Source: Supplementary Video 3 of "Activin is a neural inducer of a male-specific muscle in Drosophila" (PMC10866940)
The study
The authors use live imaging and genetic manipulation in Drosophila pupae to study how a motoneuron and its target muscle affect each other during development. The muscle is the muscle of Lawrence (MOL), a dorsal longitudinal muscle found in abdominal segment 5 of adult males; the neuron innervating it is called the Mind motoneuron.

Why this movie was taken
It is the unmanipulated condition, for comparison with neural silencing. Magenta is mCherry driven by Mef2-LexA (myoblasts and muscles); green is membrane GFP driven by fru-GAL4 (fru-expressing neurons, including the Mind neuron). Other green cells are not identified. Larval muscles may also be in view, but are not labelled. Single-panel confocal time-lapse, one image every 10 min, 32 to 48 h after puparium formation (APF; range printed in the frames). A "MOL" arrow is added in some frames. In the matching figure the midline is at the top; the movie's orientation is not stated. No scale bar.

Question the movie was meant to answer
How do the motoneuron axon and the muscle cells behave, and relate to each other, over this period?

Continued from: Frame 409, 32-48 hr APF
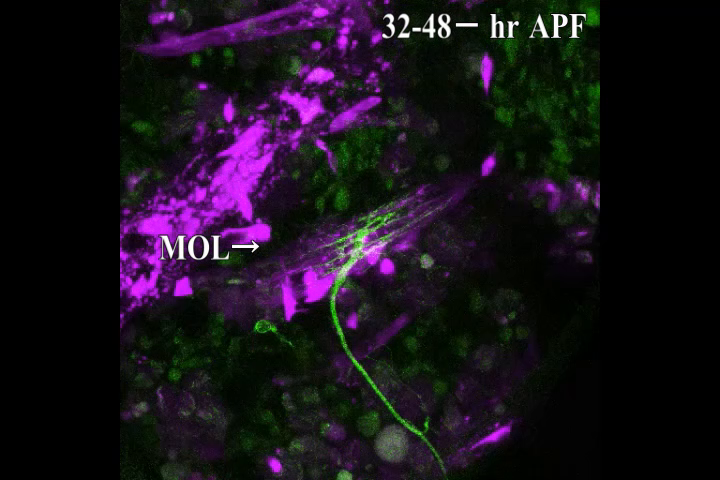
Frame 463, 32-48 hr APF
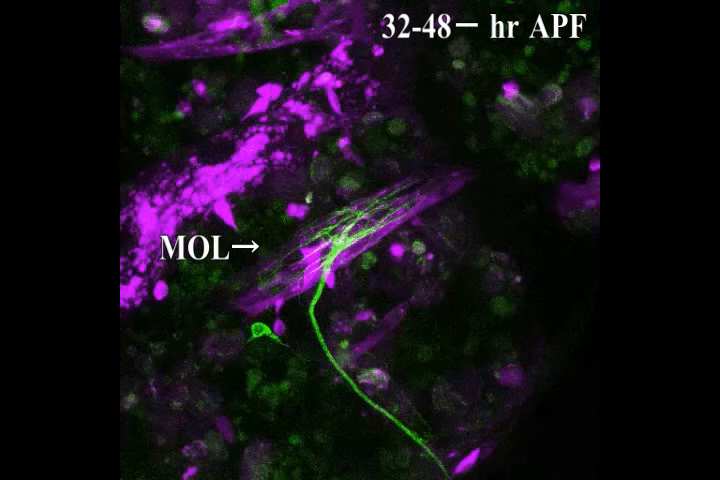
The MOL is maturing from a loose streaky sheet into a compact, tapered muscle, with the Mind arbor confined largely within its outline. The mCherry signal became smoother and sharper-edged along the base and toward both ends, as fused, aligning myotubes would produce; its overall brightness changed little, so this is organisation more than added signal. Nearly parallel GFP strands now span much of both flanks, so axon and fibres share one layout.

Few separate myoblasts remain at the muscle. Those along the base merged into one tailed mass, then a cell stretched along the trunk at the nerve entry; ten minutes later it was gone from the trunk and an angular cell sat on the muscle base beside it. Bright cells then lay across the fibres beside the branch point, where an angular one persists. Entry along the nerve is therefore likely, but I cannot confirm that it is one cell throughout or that it fused. Not every cell stays: a round one now hangs from the debris-side base by a thin stalk. Spindles beyond the tip away from the debris moved off, so recruitment there seems to be ending.

The secondary spur shortened to a hook and then a faint tuft, but a very thin strand still runs from it toward the rear band, about as bright as before. Most of that branch has withdrawn or thinned, not all of it. Debris remains abundant.

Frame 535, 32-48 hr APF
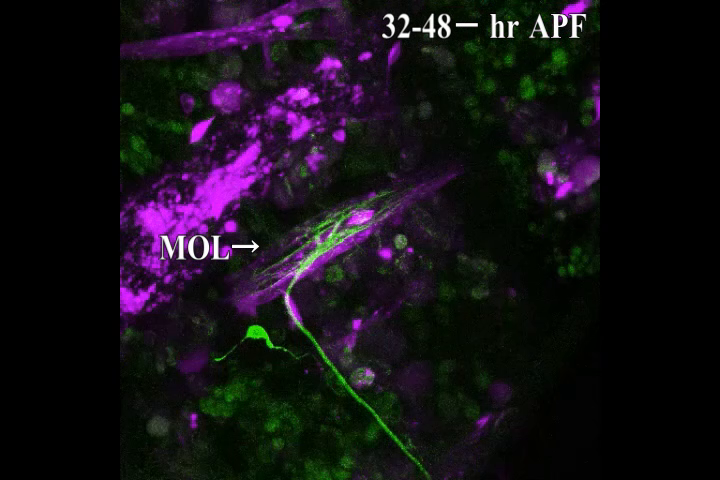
The MOL and its nerve are being reshaped together: the muscle has narrowed by about a fifth with little change in length, and the Mind axon now meets its base nearer the debris-side end, bends sharply, then runs along the fibres before branching. This replaces the symmetrical T I described. Muscle growth or tissue movement could shift the nerve's entry. The GFP strands have drawn into a tighter, fibre-aligned bundle; twigs briefly projected beyond the front edge but did not last, so stabilisation seems favoured over muscle. Behind, the last thin remnant of the secondary strand stayed traceable for most of this period and has now faded below detection, apart from a tuft at its base, so that branch has probably withdrawn or degenerated.

The bright cell beside the branch point apparently passed between the branches into the opposite flank and stretched along the fibres, still distinct, so entry into the muscle precedes any fusion. At the new bend, a myoblast flattened against the nerve, slid outward, then elongated back along it. This is the clearest sign that the axon is a two-way substrate.

Nearby, the unidentified GFP-positive, neuron-like cell has brightened and now shows two longer processes, one ending near the motor trunk, through growth, rising reporter or a focal change. Debris persists.

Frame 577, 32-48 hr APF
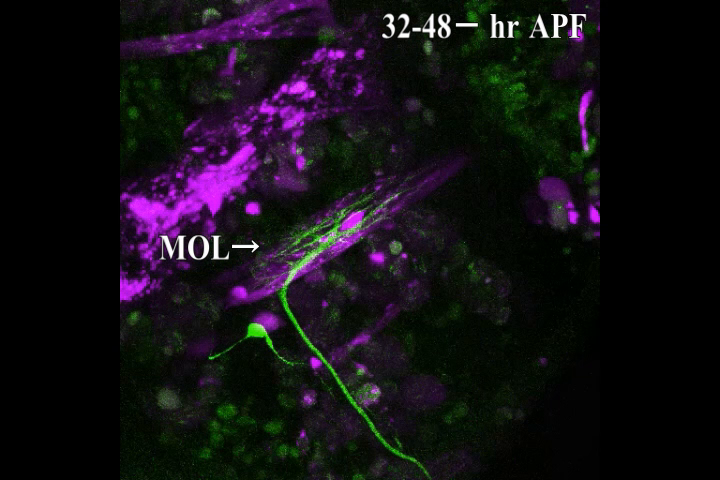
The MOL and the Mind arbor are now largely stable in layout, while the last visible myoblasts stay mobile around them. The axon keeps its sharp bend at the muscle base and its fibre-aligned strands. Fine twigs briefly thickened into a dense mesh and then thinned again, so terminal sampling probably continues within a fixed framework, though focus may contribute.

The myoblast stretched along the nerve left the bend, rounded up and travelled down the trunk away from the muscle; a bright cell now sits where the neuron-like cell's process meets the nerve, probably the same one. Nerve contact therefore does not commit a cell to this muscle. The bright cell inside the MOL narrowed, then became compact again, still unfused. A rounded cell now sits at the debris-side tip, so recruitment may not be over, as I suggested earlier.

Behind, a smoother mCherry band is visible again, so the rear band's earlier fading was probably focal. Debris has barely changed.

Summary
The printed clock gives only the 32-48 h APF range, so times within it are estimates from frame order at 10 min per image. At about 32 h, Mef2-driven mCherry marks scattered, spindle-shaped myoblasts, with a sparse, forked fru-driven GFP process among them. Within about two hours that process becomes a trunk with side branches, while the leading cell and others lengthen into dim bands lying across the nerve, probably nascent myotubes. From about 36 to 40 h, axon branches and muscle precursors share one axis, and myoblasts gather where the nerve enters. By about 42 h, the labelled MOL is a streaky sheet with a T-shaped arbor spanning both flanks. Between about 45 and 46 h it narrows by about a fifth, and near 48 h it is compact and tapered, with few separate myoblasts and a finely branched arbor lying largely within it. Myoblasts probably accumulate around the nerve, spread along fibres and fuse, while muscle order channels axon growth and off-target twigs withdraw. Fusion was never resolved. The globular mCherry mass persisted; it is probably larval muscle remains, which are known to stay fluorescent for days [PMC4855724].

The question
Axon and muscle develop together. The axon branches among unfused myoblasts before a discrete muscle is visible, cells cluster around its trunk and arbor, and both then align and consolidate into one innervated bundle. The movie answers this clearly for the overall sequence, but only partly for the relationship. Intermingling is visible from the start, myoblasts pack the branch point beside parallel strands by about 38 h, the T-shaped arbor lies along the fibres by about 42 h, and the compact innervated MOL is present at the end. The other bands that formed beside it are probably ordinary longitudinal muscles, which recruit fewer myoblasts than the MOL [PMC8316392]. Overlap does not prove contact, shifting focus hides cells, and 10 min intervals prevent tracing each one. In the study's silenced-neuron movie, the axon terminal withdraws and the band labelled MOL is then lost at about 42 h while a neighbouring band survives, so activity appears to be needed to keep the pair together. Whether the nerve attracts myoblasts remains open.

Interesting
First, myoblasts appear to use the nerve as a two-way track. At about 44 h one lay along the trunk and an angular cell then appeared on the muscle base beside it; after 46 h another elongated along the nerve at the bend, rounded up and moved down the trunk, away from the muscle. Nerve contact may guide cells without committing them. Confidence is moderate for the entry and good for the exit; sparse photoconversion with faster three-dimensional imaging, or laser-cutting the nerve, would test it.

Second, a secondary GFP strand reached a neighbouring, rear muscle band, shifted its tip to the band's base, thinned over several hours and became undetectable by about 47 h. This could be slow pruning of a branch on an alternative target, or withdrawal of a neighbouring axon. The thinning is well supported; when contact ended and by what mechanism are not. Single-neuron labelling would identify its source, and ablating the band would test target dependence.

Third, a GFP-positive, neuron-like cell with two processes emerges near the motor nerve from about 41.5 h and brightens for about four hours. Similar cells appear late in the silenced movie, so it is probably a regular peripheral neuron, perhaps sensory, that turns on the reporter independently of Mind activity. Its shape is clear, but its identity and any connection to the nerve are guesses. Neuronal and sensory markers, single-cell labelling and ablation would test them.

